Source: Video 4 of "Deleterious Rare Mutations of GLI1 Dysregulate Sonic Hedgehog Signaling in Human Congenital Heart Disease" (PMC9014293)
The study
The authors sequenced GLI1-3, transcription factor genes of the Sonic hedgehog pathway, in children with congenital heart disease and in controls. They tested rare GLI1 variants in cultured cells and by overexpression in zebrafish embryos.

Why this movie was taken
It is one of five recordings of heart blood flow and beat rate in zebrafish embryos overexpressing wild-type human GLI1. Plasmid (2-3 nl at 40 ng/μl) was injected at the 1-2 cell stage. The red signal fits the Cmlc2-mCherry strain, in which mCherry marks heart muscle; blood itself is not labelled. The matching still images were taken 72 h after injection on an Olympus IX83 inverted fluorescence microscope; the same is likely but not stated for this movie. Single panel, one embryo. The frame interval is not given and no clock is printed. The scale bar reads 100 pixels (in Chinese), so the physical scale is unknown.

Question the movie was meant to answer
What do the shape and beating of the heart look like in this embryo overexpressing wild-type human GLI1?

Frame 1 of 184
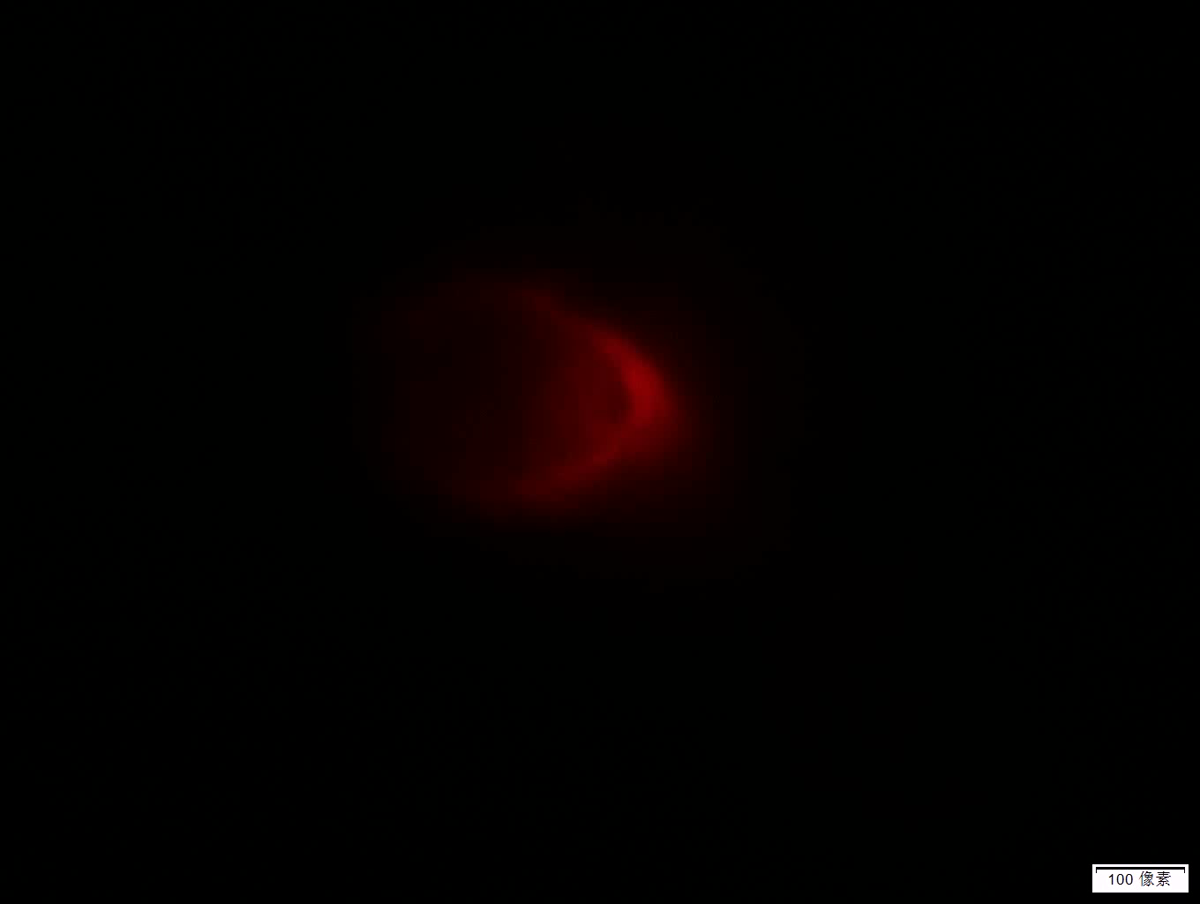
The embryonic zebrafish heart is a muscular tube folded into two chambers in series. Blood enters a thin-walled atrium, passes the atrioventricular canal, and leaves through a thicker-walled ventricle and outflow tract. Pacemaker cells at the inflow normally start each beat. The electrical wave crosses the atrium, slows at the canal and then spreads through the ventricle, so the chambers squeeze in turn. Here mCherry, probably driven by the cmlc2 (myl7) promoter, marks cardiomyocytes; blood is unlabelled, so flow can only be inferred from wall motion. This embryo carries excess wild-type human GLI1, a transcriptional activator at the end of Hedgehog signalling. In zebrafish, Hedgehog signalling promotes cardiomyocyte production (PMC12863301), so the recording asks whether the heart still forms and beats well under that load.

At this moment the myocardium forms a bright, strongly bent cap, its two arms joining at a rounded apex around a dimmer interior. Behind the open side of the cap lies a larger, much fainter rounded sac, with a shallow notch in the outline where the stronger arm meets it. The cap is probably the ventricle, whose thicker muscle glows more, and the sac a wide atrium. The blur hides the canal between them, so one large chamber seen at a tilt cannot be excluded, and one frame cannot tell contraction from relaxation.

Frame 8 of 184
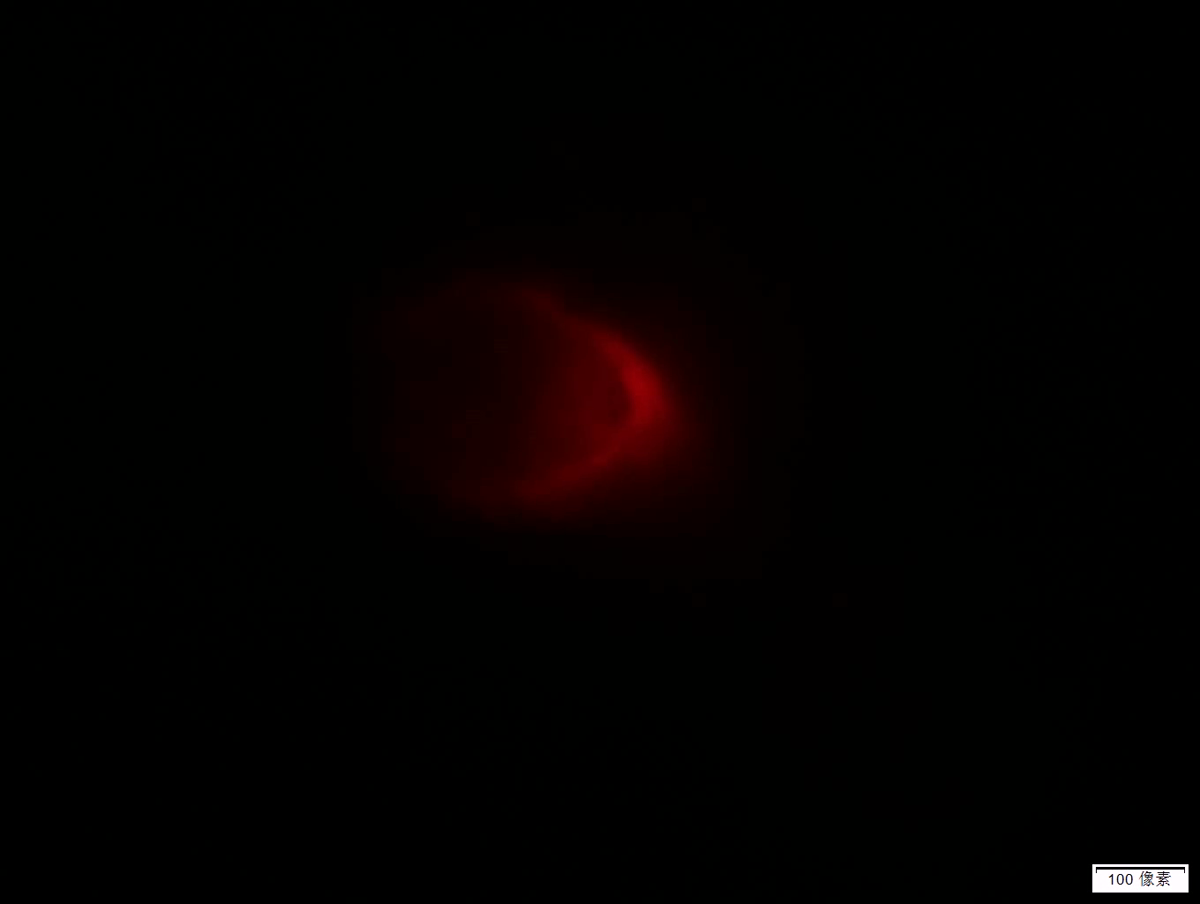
The myocardium stays almost still over these seven frame steps, with no clear squeeze or refilling. The apex and both arms of the mCherry-labelled wall keep nearly the same curve and spacing. The apex may sit very slightly inward and the space behind it look a little less dark, but these differences are too small in this blur to call the start of a contraction.

The muscle may be in the relaxed interval between beats, when calcium has been pumped back into its stores and the wall waits for the next electrical wave. The wall in view could instead be moving weakly or along the line of sight, which would hardly shift its outline. Zebrafish hearts at about three days usually beat two to three times per second, but without a frame interval I cannot say how much of a cycle this covers. It is therefore no evidence yet of arrest or a slow rate under excess GLI1.

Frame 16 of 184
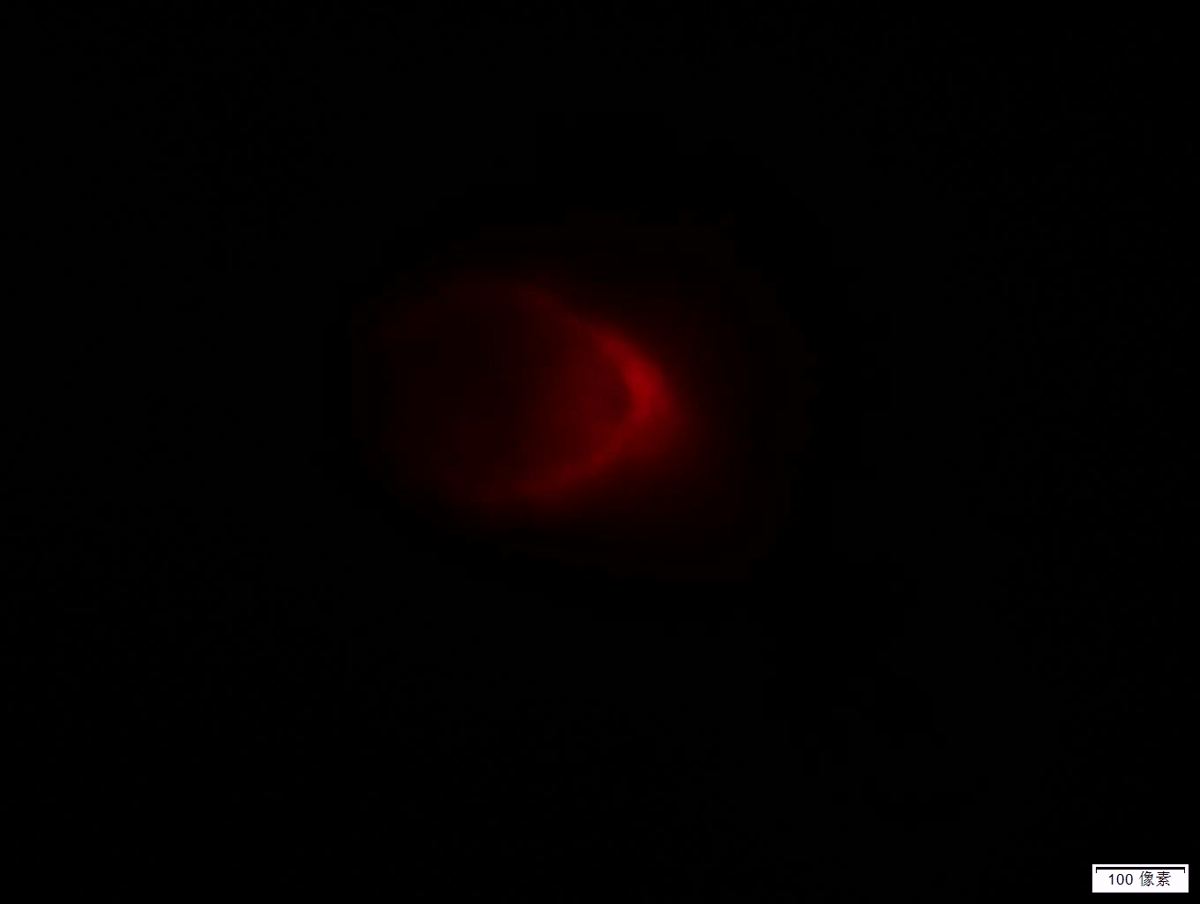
The heart makes its first beat-like movement in this interval. By frames 10-11 the mCherry-labelled cap, probably the ventricle, draws in very slightly. At frame 12 its apex and stronger arm jump outward by about 4% of the heart's visible length, while the fainter sac behind, probably the atrium, narrows as its wall on the weaker-arm side moves inward. The picture is held unchanged through frame 14, so the true peak and duration are unknown. By frames 15-16 the apex has sprung most of the way back and the sac has widened again.

A sac that narrows as the cap is carried out fits an atrium squeezing blood into a ventricle that fills. In other zebrafish larvae the ventricle hardly widens until the atrium contracts (PMC8771564). A swing of the whole heart would also move the apex, but would not by itself narrow the sac.

A faint shoulder of signal beside the weaker arm probably comes from myocardium out of focus. One movement sets no rate and says nothing yet about GLI1.

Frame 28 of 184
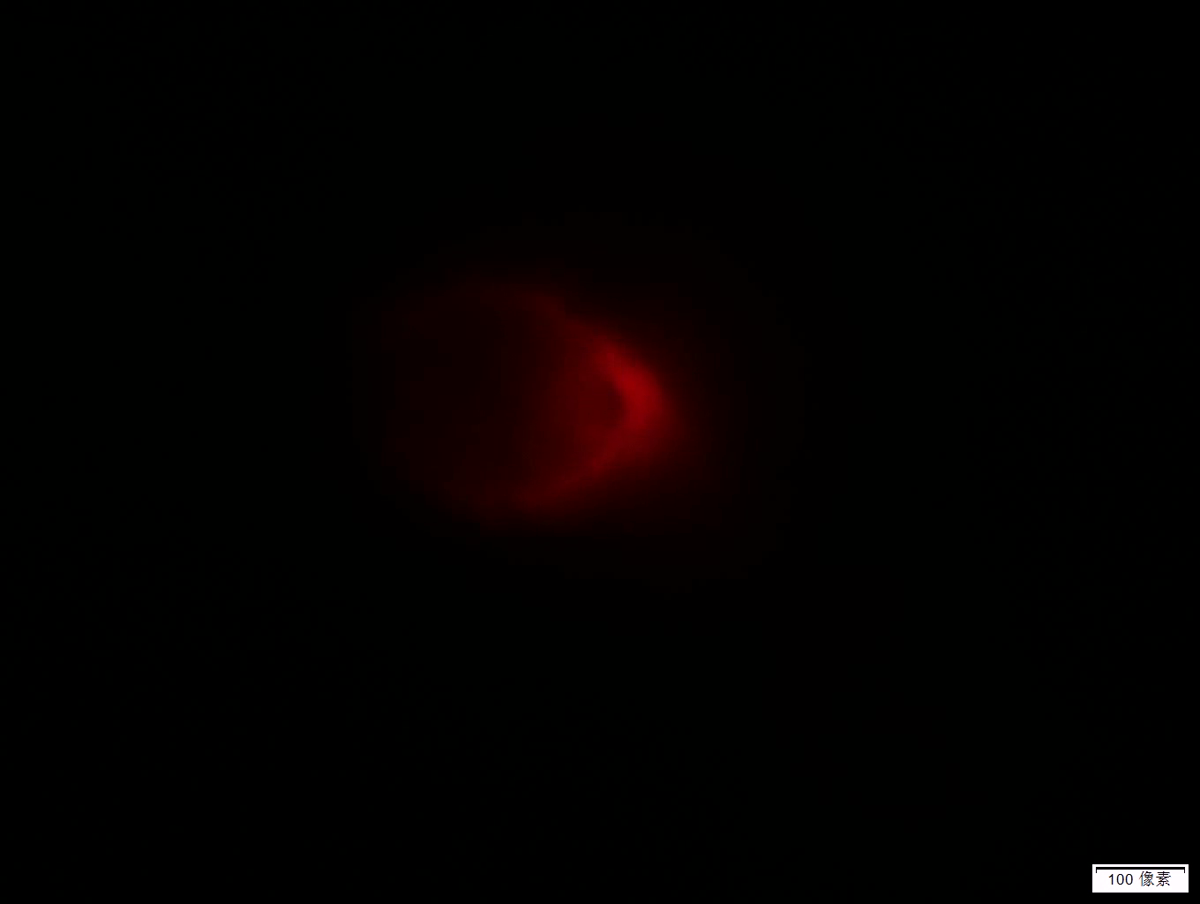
The heart settles after the movement at frame 12 and then begins a second one. From frame 16 to 27 the mCherry-labelled apex drifts slowly back inward and the sac's wall eases outward, in steps that shrink with time, as expected of muscle and lumen returning to rest. At frame 28 the cap changes abruptly: its stronger arm shifts inward and straightens, its band looks broader and brighter, and the apex draws in slightly. The weaker arm moves much less, and the fainter sac, probably the atrium, hardly moves.

This fits cardiomyocytes of the cap shortening as calcium released by an electrical wave engages their actin and myosin: muscle keeps its volume, so a shortening wall thickens. The quiet sac makes a swing of the whole heart unlikely. A first tug from the sac on the arm beside it, or a tilt through the blurred focal plane, could still look similar.

The new movement comes about 16 frames after the last, so these may be successive beats, but one interval cannot show a rhythm or a GLI1 effect.

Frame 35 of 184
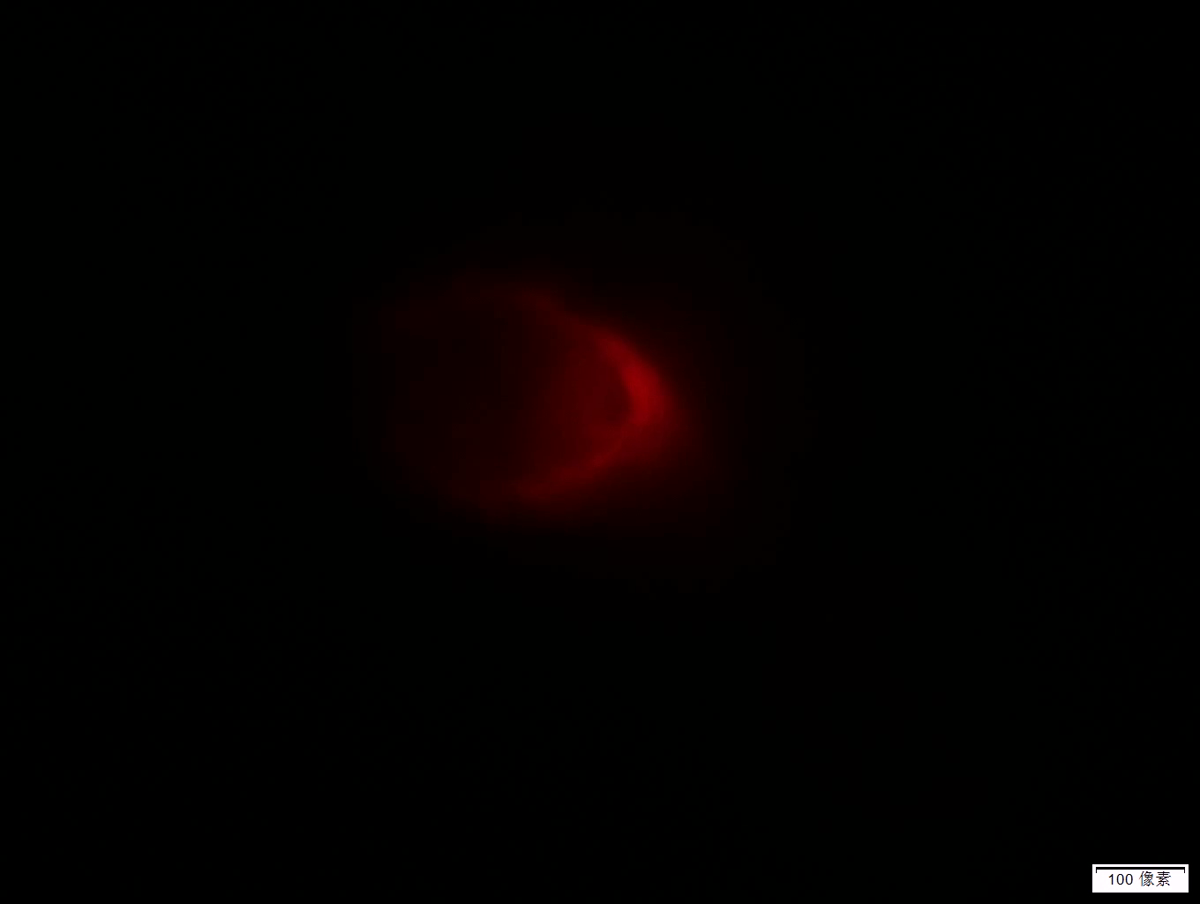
The heart completes its second movement and relaxes. At frame 29 the mCherry-labelled cap is carried outward, its apex moving by about 7% of the heart's visible length, and its outline widens. In the same step the fainter sac narrows, chiefly as its wall on the weaker-arm side moves inward. By frame 30 most of this has reversed, the sac widening as the cap draws back, and by about frame 32 only a slow settling remains, continuing to frame 35.

The sac, probably the atrium, seems to squeeze and push blood into the cap, probably the ventricle, which bulges and then recoils. This is the pattern seen at frame 12, caught here nearer its peak. Because the cap moves bodily as well as widening, part of the motion is a swing of the heart, and unlabelled blood cannot confirm transfer.

The cap narrows as the sac widens again. That could be ejection with atrial refilling, leakage back through the canal, or both chambers returning to shape. The strong phase lasts only a few frames of each interval.

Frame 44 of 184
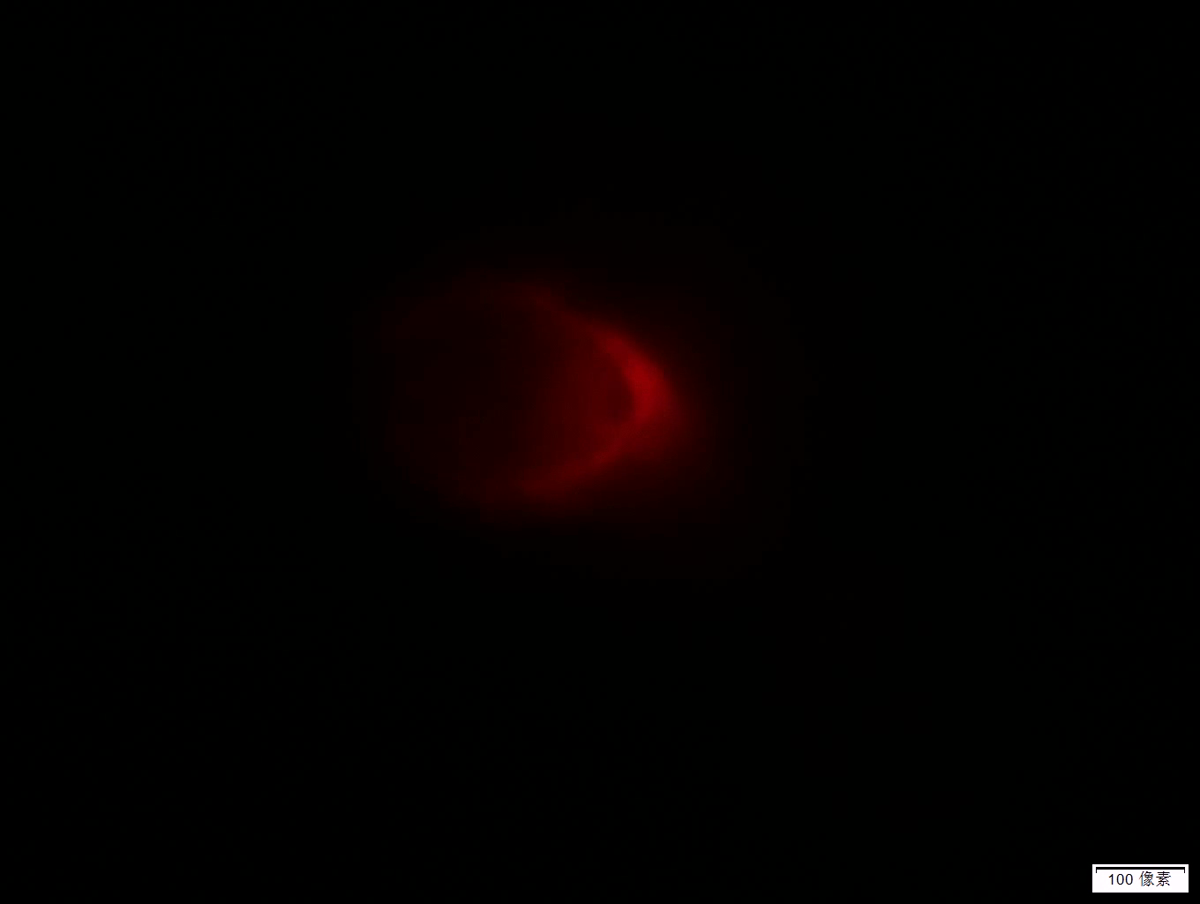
The heart makes a third movement, about 14 frames after the last peak, so an even beat is emerging. The wall stays at rest until frame 41. At frame 42 the mCherry-labelled apex and both arms are carried outward together by about 7% of the heart's visible length, and the picture is held through frame 43. By frame 44 the apex has sprung most of the way back, still slightly outward.

The fainter sac moves strongly this time. Its far end, away from the cap, shifts inward by some 5% of the heart's length and its outline narrows while the cap widens. That fits the atrium contracting from its inflow end and pushing blood toward the ventricle, and it makes a simple lurch of the whole body less likely, since one chamber shrinks as the other grows. The heart as a whole also shifts toward the apex, so some displacement remains.

Movements near frames 12, 29 and 42 suggest a repeating cycle rather than irregular twitches. With no frame interval the rate stays unknown, and no GLI1 effect can be read.

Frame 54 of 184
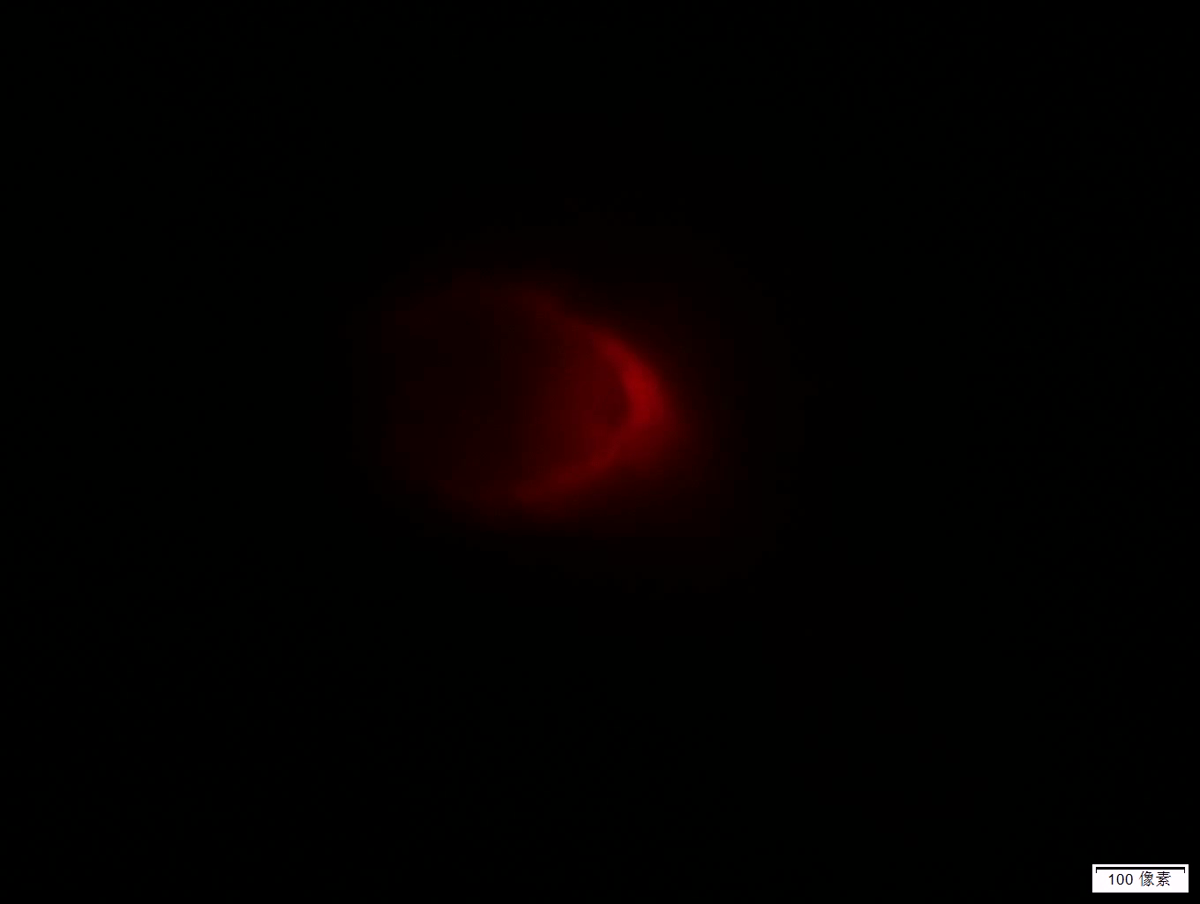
The heart relaxes after the movement at frames 42-43 and stays between beats. From frame 44 to 51 the mCherry-labelled apex eases back inward in ever smaller steps and the fainter sac's wall moves gently outward. By frame 54 the apex sits very slightly inside its average resting place, but nothing jumps, the band does not thicken and the sac does not narrow, so no new contraction has begun.

The smooth, slowing return fits muscle relaxing as calcium is pumped back into its stores, with the wall recoiling elastically. The slow widening of the sac, probably the atrium, may be refilling from the veins, though unlabelled blood cannot show it.

The same gradual settling followed the earlier movements, so it belongs to the cycle rather than to a shift of the embryo. At the spacing seen so far the next beat would be due near frame 58. The calm is therefore no sign of arrest or of a GLI1 effect.

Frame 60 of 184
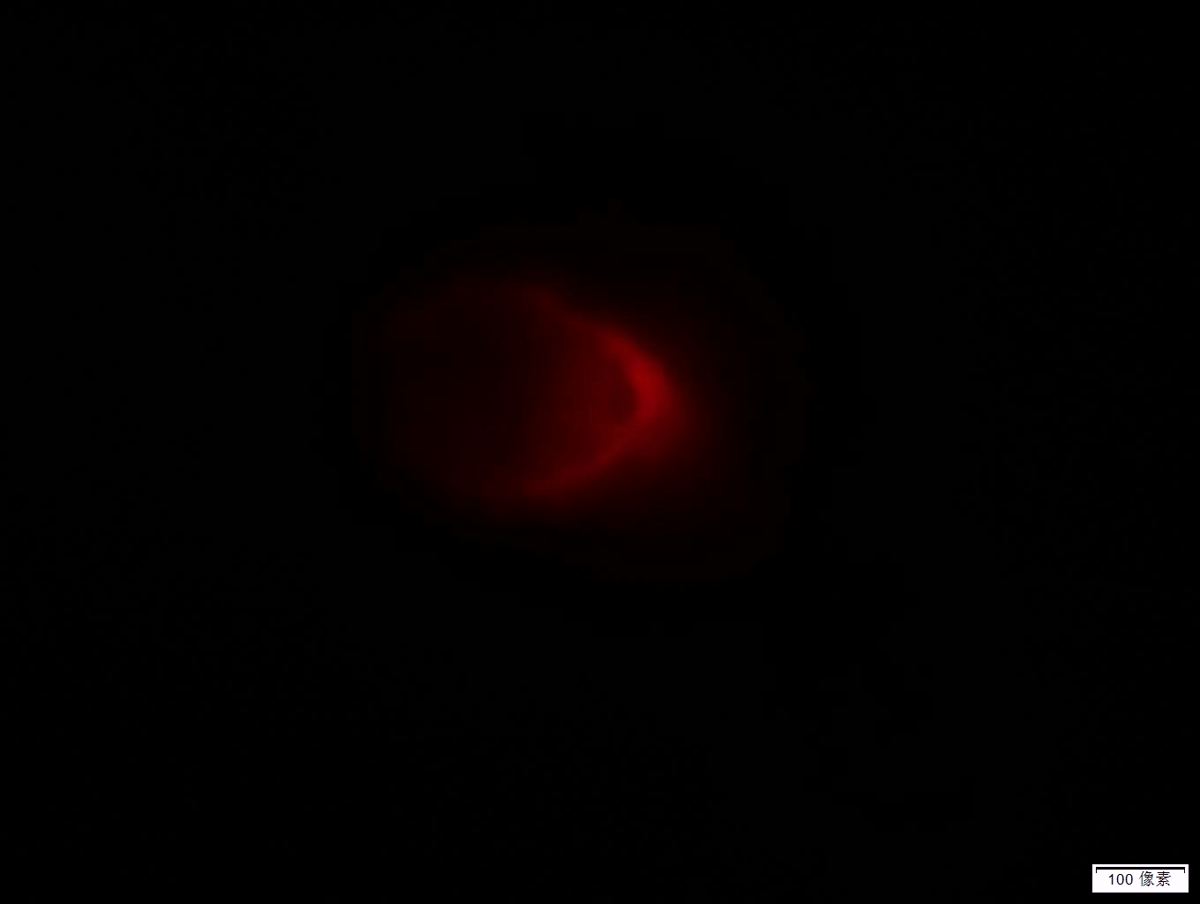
The heart beats again, in two steps that closely repeat those at frames 28-29. It rests unchanged through frame 57. At frame 58 the stronger mCherry-labelled arm pulls inward and straightens and its band broadens, while the fainter sac behind hardly changes. At frame 59 the cap is carried outward by about 7% of the heart's visible length and widens, as the sac narrows from the weaker-arm side. By frame 60 the wall has sprung more than halfway back and is still settling.

The repeated order makes random body twitching unlikely. The sac, probably the atrium, seems to squeeze and fill the cap, probably the ventricle, and the cap then recoils. The brief pull-in beforehand looks like cardiomyocytes of the cap shortening, which is odd if the atrium should lead; an early tug from the contracting atrium could give the same shape.

Movements now peak near frames 12, 29, 42 and 59, about 15 frames apart. This is a regular rhythm in frames, but without a frame interval it is not a heart rate, and no GLI1 effect follows.

